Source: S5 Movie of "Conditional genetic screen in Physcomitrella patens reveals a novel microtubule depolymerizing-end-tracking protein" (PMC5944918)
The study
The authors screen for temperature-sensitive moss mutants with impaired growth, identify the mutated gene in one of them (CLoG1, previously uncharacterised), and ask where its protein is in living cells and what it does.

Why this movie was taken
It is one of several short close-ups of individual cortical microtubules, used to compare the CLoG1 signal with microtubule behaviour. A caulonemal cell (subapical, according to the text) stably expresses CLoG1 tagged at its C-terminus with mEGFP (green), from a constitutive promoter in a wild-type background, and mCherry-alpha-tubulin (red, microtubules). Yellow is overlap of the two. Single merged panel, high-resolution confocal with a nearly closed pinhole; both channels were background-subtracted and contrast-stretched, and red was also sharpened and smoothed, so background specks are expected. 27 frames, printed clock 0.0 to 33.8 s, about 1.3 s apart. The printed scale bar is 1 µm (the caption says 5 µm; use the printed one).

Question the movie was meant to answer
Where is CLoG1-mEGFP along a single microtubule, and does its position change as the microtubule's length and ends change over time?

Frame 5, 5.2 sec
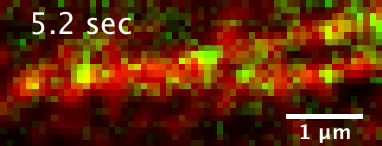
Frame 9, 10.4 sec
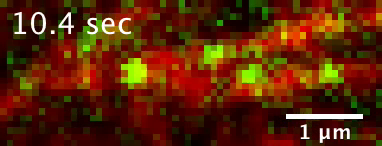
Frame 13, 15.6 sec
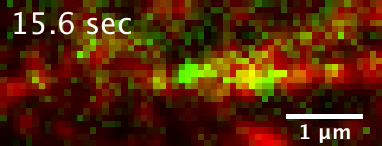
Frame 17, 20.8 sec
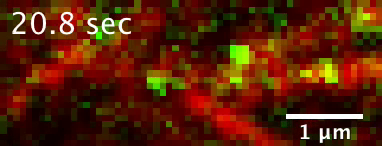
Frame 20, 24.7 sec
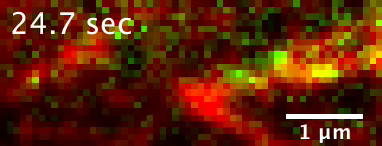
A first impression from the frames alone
CLoG1 rides one retreating microtubule end for about 3 µm. Seen: the leftmost CLoG1 patch moves rightward in similar steps for about 24 s. Strong tubulin lies mostly ahead of it and haze lies behind (clearest at 6.5, 7.8, 11.7 and 20.8 s), while other CLoG1 patches stay in place, so drift is unlikely. Known: growing-tip trackers such as EB1 leave an end once it shrinks, so persistent residence on a shrinking end is a less common behaviour. Inference: CLoG1 recognises or is retained by a depolymerising end, through curled protofilaments, slow release or diffusion on the lattice. Polarity and causation are not shown.

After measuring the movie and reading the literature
CLoG1 rides a shrinking microtubule end
A bright spot of the moss protein CLoG1 stays with the tip of a microtubule as it shrinks by about 3 µm, which is what the source paper itself reports and plots from this same movie.

Microtubules lengthen and shorten at their ends. Most known end-tracking proteins, such as EB1, leave a tip once it shrinks. The first reader saw a CLoG1 patch that stays with a retreating tip. That is real, and it is the headline of the source paper.

First, what went against it. Tubulin in this movie is noisy and bundled. A step fit at each position did not follow the patch, and around x=200-220 tubulin hardly changes as the patch passes. So this movie alone shows a shrinking end only for about the first micrometre.

The patch itself is clear. It makes a straight line in a kymograph, moves 2.26 µm between frames 3 and 16 at 8.3 µm/min (r2 0.996), and 3.1 µm by frame 21. Neighbouring patches stay still, so this is not drift. Tubulin is brighter ahead than behind in 14 of 14 frames, and its loss on the left is timed to the passage, as a time-shift control shows. A larger, later loss fits a second filament shrinking.

Two details needed correction. From about frame 14 the followed patch rises to the upper side of the bundle. The leftmost patch after that, including the one at 20.8 s, is a second patch following at the same speed, with a weak track at frames 18-20.

The behaviour repeats in 4 of 4 other close-ups examined. In S4, S6 and S8 tubulin lies ahead of the patch in 29/29, 38/38 and 12/13 frames, and tubulin loss is timed to its passage; S9 was judged by eye. In two growth phases, S8 and S9, no strong patch sat on the advancing tip. These are examples picked by the authors. Transport along an intact filament is therefore unlikely. What holds CLoG1 there, which end it is and whether it drives shrinkage are untested.

The paper reports all this. Fig 7B is this field, with arrows on the same patch and a kymograph in which the second line can also be seen. Fig 7C gives 46 ends with a fast class of 7.9 ± 2.9 µm/min, which contains my value. Its second labels look like frame numbers, not the movie clock.

One loose end is not discussed. Two of two measured stationary patches in the path vanish as the end arrives, while the moving patch brightens. The end might gather bound CLoG1, but clipped intensities, and the loss of the filament itself, explain this as well. Persistence on shrinking ends is known for yeast Kar9. The finding is correct, and already published from this movie.

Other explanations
1. Motor-like transport along intact filaments: the tubulin left behind A in mid-field favours it. Against: red loss timed to passage on the left here and in 3 of 3 other movies tested, and patches sitting at the filament's limit in S6. About 4%.
2. Stage drift or focus: stationary patches exclude drift; focus does not make a constant-speed line. Under 1%.
3. Noise or display stretching: intensities are clipped and not quantitative, but a 14-frame line with r2=0.996 is not noise. Under 1%.
4. Non-specific accumulation of an over-expressed fusion: cannot be separated here. The fusion rescues the mutant but expression is constitutive. This bears on mechanism, not on the observation.

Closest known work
PMC5944918 (opened, the source): same protein, same movie, same claim, kymograph and statistics. Left as new: only the undescribed second patch and the suggestion that an end gathers patches from its path.
PMC9859758 (opened): yeast Kar9 +TIP body persists on shrinking, but also growing, plus ends; CLoG1 was not seen on growing ends.
PMC10980340 (opened, commentary): plant SPR2 tracks and stabilises minus ends; different protein, minus-end specific.
PMC5674893 (search result only, not opened): outer kinetochore components track depolymerising ends in yeast.

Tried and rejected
Phase-correlation drift test: all zeros, uninformative. Single change-point in red: does not follow the patch. Automatic tracking of A after frame 23 jumps between patches, not used. Straight-line S4 kymograph misses the curved path, so direct tracking was used. S8 red-front finder jams at its limit in the shrinking phase, so the tip/lattice ratio there is not relied on. Searches found no other report of this protein or of gathering at a shrinking plant end.

